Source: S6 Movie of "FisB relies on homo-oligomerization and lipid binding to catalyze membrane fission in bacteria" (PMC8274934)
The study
The authors ask how FisB, a protein needed for the last membrane fission step of engulfment during sporulation in Bacillus subtilis, reaches its site of action. One candidate they test is the cell wall synthesis machinery.

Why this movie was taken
It is a comparison movie without FisB. It is a crop of one cell from a larger field (S5 Movie). The strain, BDR2061, expresses GFP fused to Mbl, an MreB-like protein associated with cell wall synthesis, induced with 10 mM xylose for 30 min in CH medium. This is the untreated condition; separate movies use the cell wall synthesis inhibitor fosfomycin. Cells were washed and placed on a 2% PBS agarose pad. Single panel, greyscale: bright signal is GFP-Mbl. TIRF microscopy, so only fluorescence close to the coverslip is seen; 488 nm excitation, 50 ms exposure, 1 frame per second; 20 frames of 30 × 30 pixels. No clock is known. Scale bar 5 µm.

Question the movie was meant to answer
How, if at all, does the GFP-Mbl signal change position over time in an untreated cell?

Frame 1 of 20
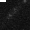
Mbl is a bacterial actin homologue that assembles into short filaments on the inner face of the *B. subtilis* membrane. In other work on growing cells, these filaments move with the Rod complex, in which RodA and a class B partner (PBP2A or PBPH) insert new peptidoglycan along the side wall. Synthesis itself drives the movement, typically at tens of nanometres per second (41 nm/s for MreB in PMC11208587, about 55 nm/s for MreB and Mbl in rich medium in PMC5467245) and roughly perpendicular to the long axis, because the filaments align with the direction of greatest membrane curvature (PMC5854468). Fosfomycin blocks MurA and so starves the machinery of precursor. This untreated cell therefore provides the reference: if synthesis is running, some GFP-Mbl patches should travel steadily across the cell's width, and FisB's motion can later be compared with that.

At the start, Mbl is concentrated in discrete assemblies rather than spread evenly along the membrane facing the coverslip. One compact patch with a smaller one beside it, a fainter irregular signal farther along, and a bright patch cut off by the edge of the view fall on one line, probably the same cell or chain. Each patch may contain several filaments that the microscope cannot separate. The cell outline is not visible, so its axis is only inferred from the row of patches, and the dimmest signal is close to noise. A single frame cannot show whether any assembly is moving.

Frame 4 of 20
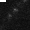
Mbl signal is now concentrated at a second site along the cell. Where there was only faint, irregular signal, a compact patch appeared within a second and has persisted and grown since, becoming the brightest assembly, so it is unlikely to be noise. Probably a filament moved around the curved side wall into the thin illuminated layer, or nearby filaments bunched together; new polymerisation is possible but cannot be distinguished here. It first shows up nearer one flank of the cell and its centre then lies roughly 0.1 µm farther in, as expected for a filament entering from the side, although part of that shift comes from a faint arm on its inner side.

The original patch stays where it was, dimming and then recovering, so its brightness changes are not evidence of disassembly. It is smeared mostly along the inferred cell axis while dim and is nearly round again by the end, whereas the newer patch's arm leans across the axis, as expected for a filament lying around the circumference.

At the tens of nanometres per second reported elsewhere, three seconds would carry a filament only about 60–150 nm. The newer patch's shift fits that range, but it is too short and too tied to the change in shape to establish directed motion; the original patch shows none.

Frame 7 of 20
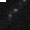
The brightest Mbl assembly continues to shift around the cell's circumference. Its centre moves by just under 0.1 µm in three seconds along its former faint arm, roughly perpendicular to the inferred cell axis and onward in the direction of its earlier shift, which is what wall synthesis driving the filament would produce. The timing argues for some caution: most of the shift came in the first second, as the separate arm and core merged into one broader patch. Redistribution among unresolved filaments, or one filament tilting in the thin illuminated layer, could move the centre in the same way.

The lower-signal neighbouring patch changes shape and wavers by a similar amount but returns, so it is holding its place. A third assembly, farther along the same line and cut off by the edge of the view, becomes brighter and shifts by a similar distance across the axis toward the opposite flank, though its truncation makes that position less certain. Because the patches do not shift together, drift of the whole cell is an unlikely explanation. Directed travel is plausible for the brightest assembly but three seconds do not establish it.

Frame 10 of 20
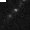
The brightest Mbl assembly takes on the shape of a filament lying around the circumference while its travel nearly stops. From a rounded patch it becomes a short bar crossing the inferred cell axis. The change is clearest around the second of these three seconds, along with a rise in brightness, and both persist. Either a filament settled flatter into the illuminated layer as it lies on the part of the membrane nearest the coverslip, or several lined up along the steepest membrane curvature. Two unresolved filaments sliding apart could also stretch the patch without moving its centre.

The patch's centre advances by only about 20 nm in three seconds. That is a pause or a slow stretch; it does not undo the displacement already made, and in other work moving MreB filaments also pause (PMC11208587). The neighbouring patch spreads and then becomes compact again, also nearly in place, while the patch cut off by the edge of the view brightens and appears to keep sliding toward the opposite flank. If synthesis drives these assemblies, it need not run at every site at once. Washed cells on PBS agarose may also lack nutrients, which could slow it.

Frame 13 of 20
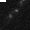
The brightest Mbl assembly resumes its travel around the circumference, in successive steps that all go the same way as its earlier shifts. Its centre moves by about 0.13 µm over three seconds, almost purely across the inferred cell axis, while the lower-signal neighbour changes shape but moves much less, so whole-cell drift does not explain it. That is roughly 40 nm per second, within the range reported for synthesis-driven MreB and Mbl, and it suggests that the preceding stretch was a pause. Redistribution among unresolved filaments remains possible, but would have to keep pushing the centre in one direction.

The circumferential bar does not keep its form: it rounds up, broadens, then becomes a dimmer, shallower bar nearer one flank. The filament is probably starting to curve out of the thin illuminated layer as it travels; bleaching could contribute to the dimming. The patch at the edge of the view fades and partly leaves it, and a separate, diffuse signal gathers on the near side of it, about half a micrometre closer along the cell, so Mbl is probably entering the illuminated layer at a new site.

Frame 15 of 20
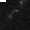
The brightest Mbl assembly stops shifting and loses signal over these two seconds. Its centre stays within about 20 nm while the bar becomes an irregular patch and then a weak core with faint flanks. It stops well to one side of where it first appeared, and it does not drift back, so this looks like another pause, or a filament now climbing the side wall, where further movement is mostly away from the coverslip and hard to see. Two seconds cannot separate these.

The neighbouring assembly also dims and spreads without clearly travelling. The newer signal farther along, distinct from the patch cut off by the edge of the view, gathers into a compact patch mostly within the first second and brightens to at least match the middle one. It sits toward the flank opposite the one the middle patch is approaching, which is where a filament moving in the same direction would come into the illuminated layer. Because the assemblies change in opposite directions, bleaching or a uniform focus change cannot account for everything. Mbl filaments are probably entering and leaving the thin layer as they move around the side wall, or separating and bunching below the resolution limit. Local tilting of the cell could also do this, and loss of signal alone does not show disassembly.

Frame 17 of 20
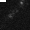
The Mbl assembly in the middle of the row, until recently the strongest, now almost disappears from the illuminated layer as it reaches the flank of the cell. Over the first second its core shrinks to a faint bar across the inferred cell axis, and by the next only a weak smear is left. Its centre shifts by about 0.1 µm around the circumference, in the same direction as all its earlier steps; so little signal remains that this last position is uncertain, but the direction fits. Most likely its filaments are moving up the curved side wall out of reach; dispersal, disassembly and bleaching remain possible.

The farther assembly meanwhile strengthens and tightens into the brightest patch and moves about 70 nm inward from its flank, the same way around the cell as the middle patch. Mbl is probably being carried into the illuminated layer there, so uniform bleaching or defocus cannot explain both changes. The original patch tightens, then spreads again in place. One assembly leaving at one flank while another comes in from the other is what circumferential travel through a thin illuminated strip would look like.

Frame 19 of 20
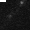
The middle Mbl assembly finishes fading almost to background at the flank it had reached. Its weak smear can still be made out in the first second and is barely detectable by the next, too faint to say whether it still moves. No comparable patch appears beside it around the circumference, but none is expected if the filaments have climbed the side wall, because TIRF lights only the part of the cell nearest the coverslip, roughly the bottom third in one similar set-up (PMC5467245). Dispersal, bleaching or disassembly could also remove the signal.

The farther assembly remains compact and strongest. Its centre steps onward by about 40 nm and then back, so it makes no net progress across the cell in these two seconds. A faint spot beside it in the last second is too brief to call a new filament. The original patch loses signal mostly in the first second, then condenses around a dim core, nearly in place.

Over these two seconds, Mbl's distribution changes through local loss and retention of signal, with no net circumferential travel that the frames can resolve.

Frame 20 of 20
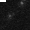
The farther Mbl assembly steps onward across the cell in this last second, while the original patch brightens where it is. The farther one shifts by about 60 nm around the circumference, in the direction it had been moving since it appeared, and lengthens slightly across the axis, as expected of filaments lying around the circumference. The original patch gathers from a dim core with diffuse flanks into a brighter, compact spot. Its centre moves by only about 40 nm, back within the range over which it has wavered all along, so this looks like local bunching or noise in the centre rather than synthesis-driven movement. Its recovery also argues that the preceding dimming was not simply bleaching. At the middle site the signal is barely above background.

Across the whole movie, the Mbl assemblies behave differently. The middle one crosses the illuminated strip from one flank toward the other, about 0.4 µm in some 15 seconds with pauses on the way, and disappears; the farther one then comes in along a parallel path; the original stays put. The two crossings are directed, circumferential motion at about 25 nm per second, as expected if wall synthesis drives the filaments, though nothing in this cell reports synthesis itself.

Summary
Mbl assembles into short membrane-bound filaments that, in other work, orient and move with the cell wall synthesis machinery around the circumference. Wall synthesis drives that movement. In this cell Mbl sits in a few separate patches, some elongated across the inferred long axis. At 0 s the original patch is present and a second site is faint. By 3 s that second, middle site holds the brightest patch.

The middle patch enters near one flank at 1 s and travels across the cell toward the other, almost perpendicular to the row of patches, covering about 0.4 µm by 16 s. It pauses between about 6 and 9 s and again near 13 s. It fades from about 12 s and is almost gone by 19 s, most likely by moving up the side wall out of the illuminated layer, though bleaching or disassembly could contribute. From about 12 s a new, farther patch condenses near the flank where the middle one had entered; it is the brightest from 15 s and moves the same way. The original patch changes shape and brightness but makes no net progress throughout.

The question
GFP-Mbl changes position by directed, circumferential motion in some patches and not in others. With the parent movie's scale bar (0.16 µm per pixel, and this crop uses the same pixels), the middle patch moves at about 25 nm per second across the axis, with only about 4 nm per second along it, and the farther patch at about 23 nm per second in its last seven seconds. The original patch moves at about 3 nm per second or less. This is slower than the 41–55 nm per second reported for cells in growth medium (PMC11208587, PMC5467245); Mbl speed follows growth rate in *B. subtilis* (PMC5467245), so the PBS pad may be slowing it. In the companion fosfomycin movie, three patches of one cell stay within about 20 nm of their places with no net drift, and across the two full fields far fewer patches move after fosfomycin (about 4% against 31% faster than roughly 15 nm per second). That comparison supports synthesis as the driver, although this cell alone does not show the cause.

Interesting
1. Patches differ in mobility within one cell: two travel while the original stays. In other work only about a third of patches show directed motion (PMC5467245). The stationary one could hold paused filaments, or several pulling in opposing directions. I am confident of the difference, not its cause. Faster, super-resolved imaging and tracking with labelled RodA would help.

2. The middle patch crosses the strip and fades at one flank as the farther one comes in from the other. Separate filaments are probably passing through the illuminated strip of membrane in the same direction. I have moderate confidence; disassembly at the end of the track could look the same. Alternating TIRF with three-dimensional imaging would separate exit from disassembly, and photoactivated Mbl would reveal exchange between sites.

3. A patch cut by the edge of the view appears to cross the axis the opposite way between 0 and 9 s before it leaves. In other work single MreB filaments reverse, perhaps because synthesis complexes at the two ends of a symmetrical filament pull in opposite directions (PMC11208587). My confidence is low to moderate, as the patch is truncated, the parent field ends at the same edge, and it may belong to another cell. Kymographs from whole cells with a membrane stain would test it.

